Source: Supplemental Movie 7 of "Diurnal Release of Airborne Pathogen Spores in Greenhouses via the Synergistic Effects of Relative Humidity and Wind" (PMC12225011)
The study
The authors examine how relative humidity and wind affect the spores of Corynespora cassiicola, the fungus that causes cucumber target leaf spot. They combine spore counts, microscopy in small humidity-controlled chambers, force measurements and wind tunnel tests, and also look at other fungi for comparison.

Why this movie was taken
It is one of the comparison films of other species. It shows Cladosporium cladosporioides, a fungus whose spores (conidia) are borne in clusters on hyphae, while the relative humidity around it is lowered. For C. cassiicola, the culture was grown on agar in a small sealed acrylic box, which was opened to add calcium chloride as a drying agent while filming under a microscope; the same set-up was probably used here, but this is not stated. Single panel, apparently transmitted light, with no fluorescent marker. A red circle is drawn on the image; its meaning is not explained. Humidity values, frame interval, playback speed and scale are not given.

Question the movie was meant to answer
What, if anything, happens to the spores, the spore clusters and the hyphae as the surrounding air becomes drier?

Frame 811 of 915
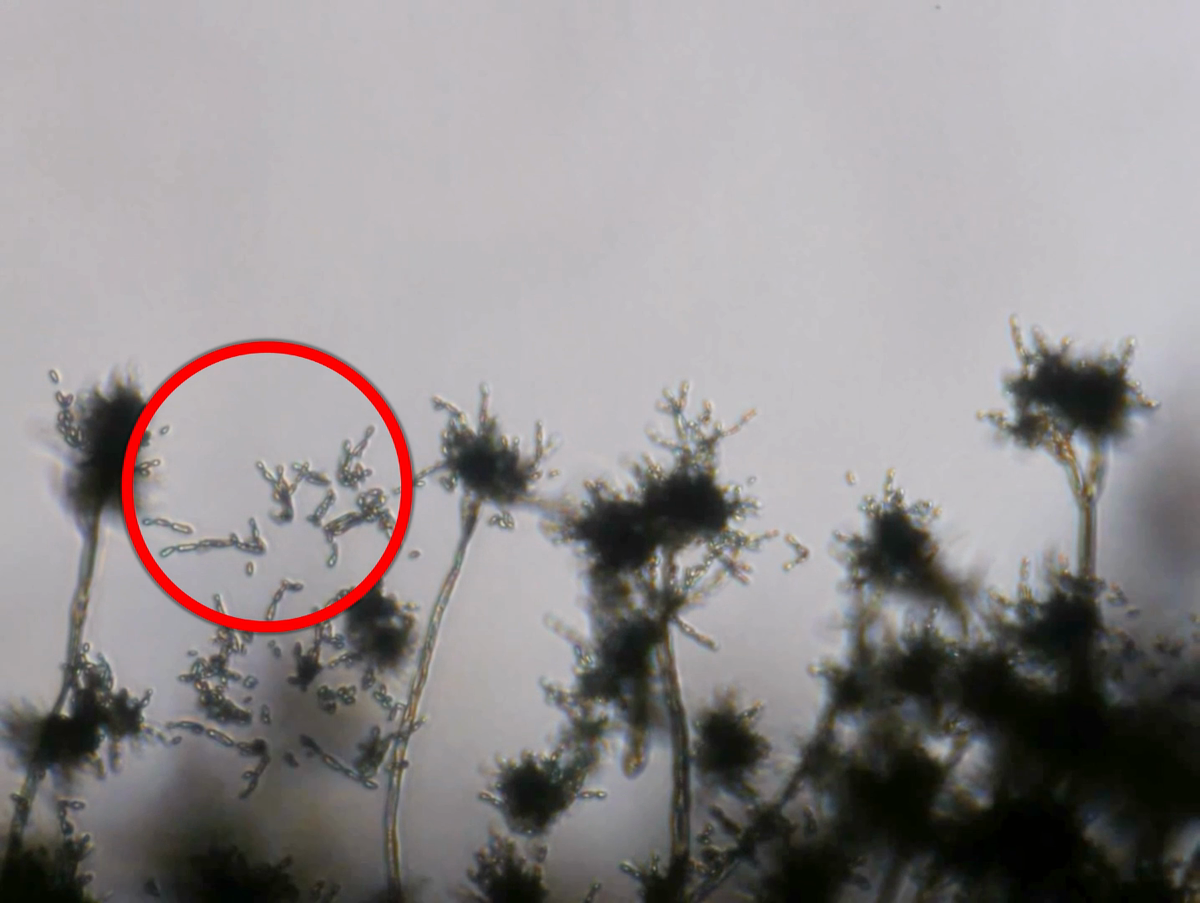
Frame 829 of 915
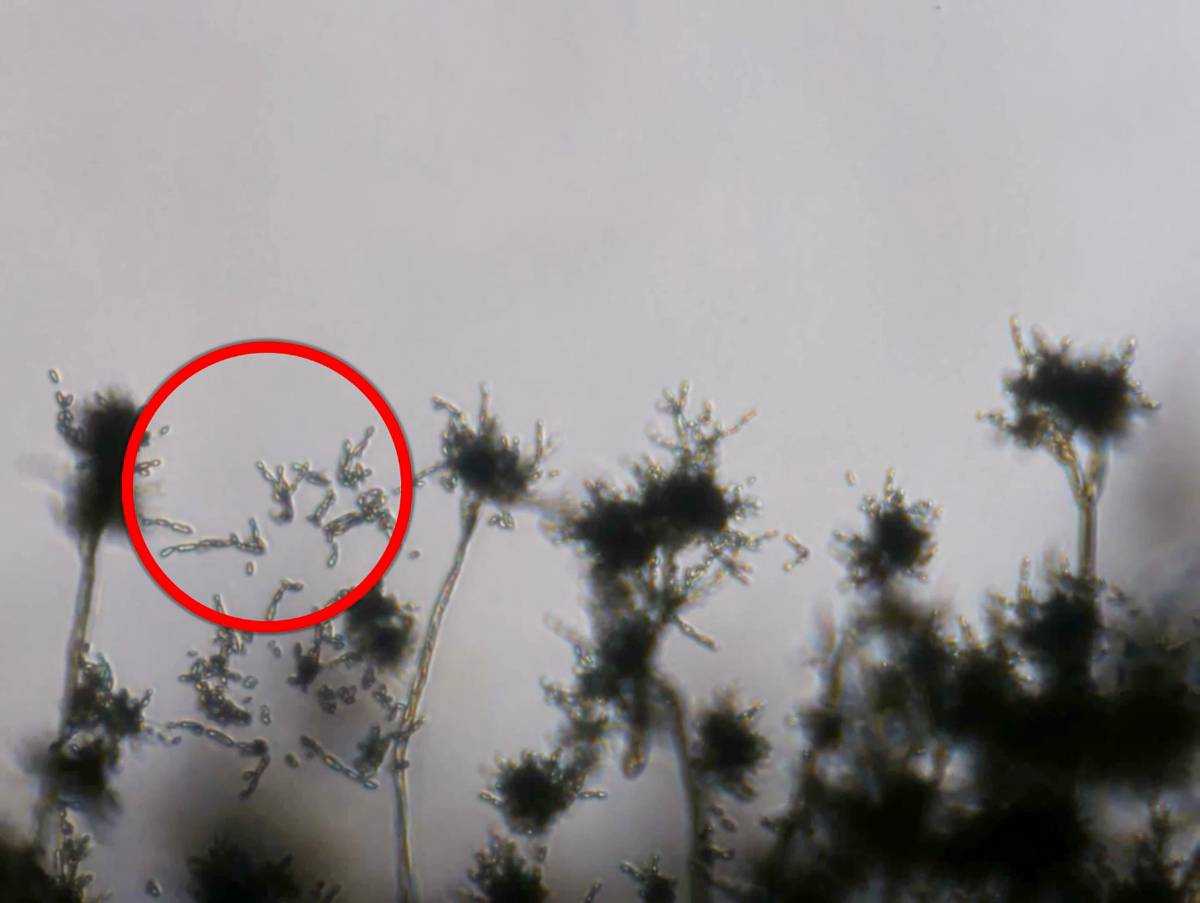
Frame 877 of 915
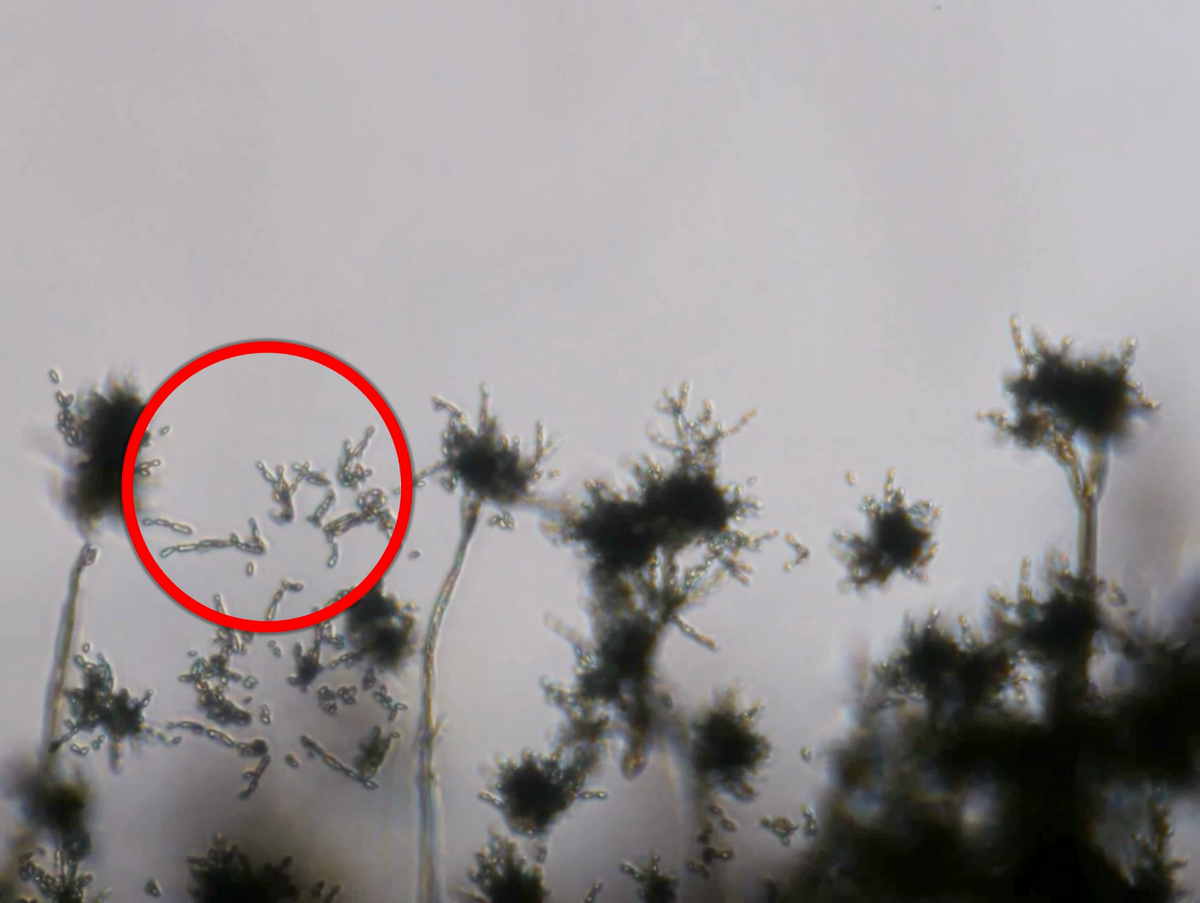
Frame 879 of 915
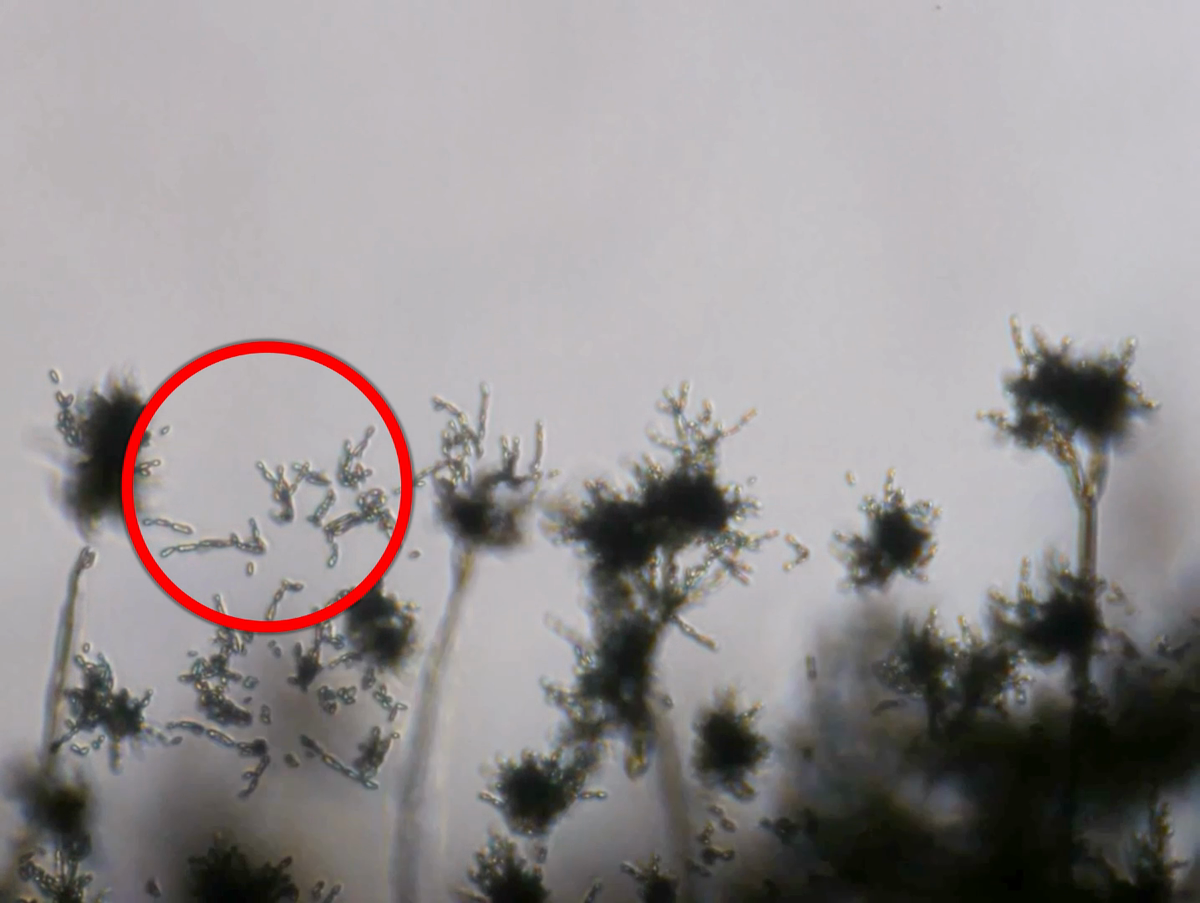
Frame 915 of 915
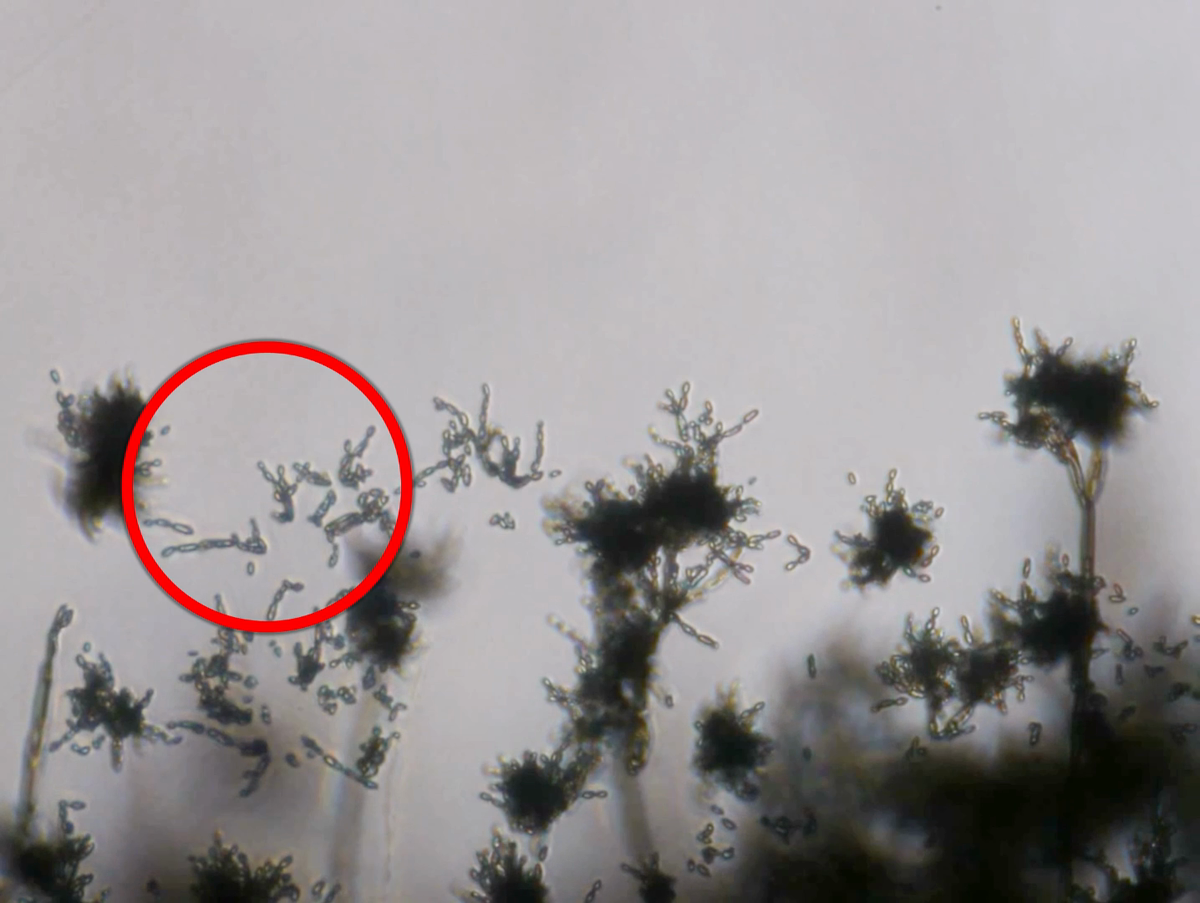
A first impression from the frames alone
The stalk loads, pulls free and its head recoils, so failure is at the stalk-head connection. Seen: the head's core is dragged down with the stalk by 829. Near 837 it springs back up, a rounded stalk tip appears, and a growing gap separates tip and head through 915. Inference: the recoil shows a connection under tension that failed near the top of the stalk, leaving nearly the whole head behind. The second tall head instead loses only its outer chains and keeps its core. The weakest link therefore differs between neighbouring conidiophores, perhaps with age, wall-contact area or pull direction.

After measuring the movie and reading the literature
A spore head springs back as stalk detaches
In one of two tall Cladosporium heads followed as a culture dried, the head was dragged down about 26 pixels, sprang back to its place and was left behind by its stalk, probably because its outer spores were stuck to the chamber wall.

What could not be tested comes first: no side view of the wall, no fixed agar block, no image of the broken tip and no second Cladosporium movie. Cause and break structure are therefore inference, from one event in one of two tall heads.

The event itself is real. The leftmost head is still to within 0.1 px until frame 827. By 829 its core has dropped 22.9 px, and by 835 it reaches 25.9 px. It is back within 3.4 px by 839 and 1.2 px by 861. Outer chains of the same head move 0.3 px or less, which argues against drift and video artefact. The stalk tip later moves 71 px further down while the head stays put.

Three details differ from the first reading. The head does not load gradually; it steps, as a lower dark head behind the same stalk drops, which suggests that load passed upward. The tip is not a bare stub; it carries two small cells, so the break lies near the stalk apex within the base of the head. And 837 is when the core unloads, not when everything is free: the tip still touches the head at 843-855 and a clear gap comes only by about 867-879.

Stalk and head were coupled, since neck and core share the 829 step, about 22 and 22.9 px. Some measurements go against a single clean snap: the neck rises about 10 px with the core at 837, and the tip moves back up about 8 px at 845. A sticky or tangled contact remains possible.

The head was probably held by the chamber wall. Detached chains and spores look sharp and motionless without support, and when the second head tears at 879 its core blurs while its chains sharpen. The tracker did not confirm the stillness of a single spore. If right, the pull is a receding culture acting on heads stuck to a window, a poor guide to release in free air.

The two heads broke at different levels, but with different pull directions, so age or strength cannot be inferred.

The source paper reports cluster oscillation and detachment singly or in multiples; Fig. 2J predates the event. SEM of the junctions (Fig. S12a) exists but could not be opened. The nearest other paper opened, on mould aerosols, already reports chains, clusters and fragments. Four other-species movies showed no clear equivalent, with a weak test. A clean observation, a partly supported reading, modest interest.

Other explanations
1. The stalk was tangled with or stuck to the head, not grown into it (about 12%). For: the tip stays in touch with the head for some 20-30 frames after the core unloads. Against: neck and core share the 829 step, about 22 and 22.9 px. A purely optical overlap with no contact is unlikely (about 2%, included here) for that reason.

2. A drying jerk of the head itself, with the stalk pull incidental (about 10%). For: the paper reports jerks and cluster oscillation in this species. Against: the dip coincides with the lower head dropping and is followed by separation.

3. The head slipped off the wall and resettled (about 5%). Against: its upper-left outer chains never move more than 0.3 px.

4. Drift, focus or video artefact (under 2%). Against: static neighbours in the same frames.

5. Within the main explanation, a torn stalk wall instead of separation at a scar or septum (about 30% of it). The tip shows two intact-looking cells, which favours separation, but the resolution cannot decide.

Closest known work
Nearest opened: PMC12225011, the source (passages). Same: this movie, cluster oscillation and detachment singly or in multiples. Left as new: the timed step, the core recoil, the approximate break level and the probable wall anchoring, all in 1 event.

PMC4959492 (opened in passages): mould aerosols with single spores, chains, clusters and fragments; cites fragments from C. cladosporioides under air flow. Same: release in pieces of different size. Different: airborne samples, no view of where a conidiophore parts.

PMC126767 (lead from its reference list): could not be opened, not tested.

PMC9785730 (abstract opening only): conidial release in Podosphaera; different fungus and method.

Seven searches gave no hit on recoil or pulling apart of a Cladosporium head. From general knowledge, not from an opened paper: these heads are branching chains made to separate at scars, so breaks at several levels are expected.

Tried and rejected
Stalk tracking: profile correlation gave +39 px at 829 (r 0.63), templates -8 px; a lower clump overlaps the stalk. No stalk strain or stalk recoil is claimed.

Grid search: the known event was hit in five patches around the head, but only two (+23 and +18 px) match the core's downward shift closely; the others gave smaller or sideways values, and one patch on the ring was a mismatch. Further hits elsewhere, most at low match, were not confirmed. 100 of 191 patches were in place at the end. An earlier version returned no output.

Isolated-spore template: weak matches with jumps up to about 16 px, probably mismatches; it did not verify numerically that single spores are still. That statement rests on viewing.

Chains in the ring lost sharpness late (23.7 to 14.3 by 915), when head 2 had drifted behind the ring (seen); this is not support for a constant focal plane.

Other movies: 7 Alternaria, 2 C. cassiicola, 1 Botrytis and 0 Curvularia patches flagged; not checked by eye, so neither for nor against.

Head 2 shell: 2-3 px residual at 879-881 with match 0.53-0.87; too weak for a second recoil.

Backward tip track: matches fall to 0.49 at 837, so early tip positions are unreliable.

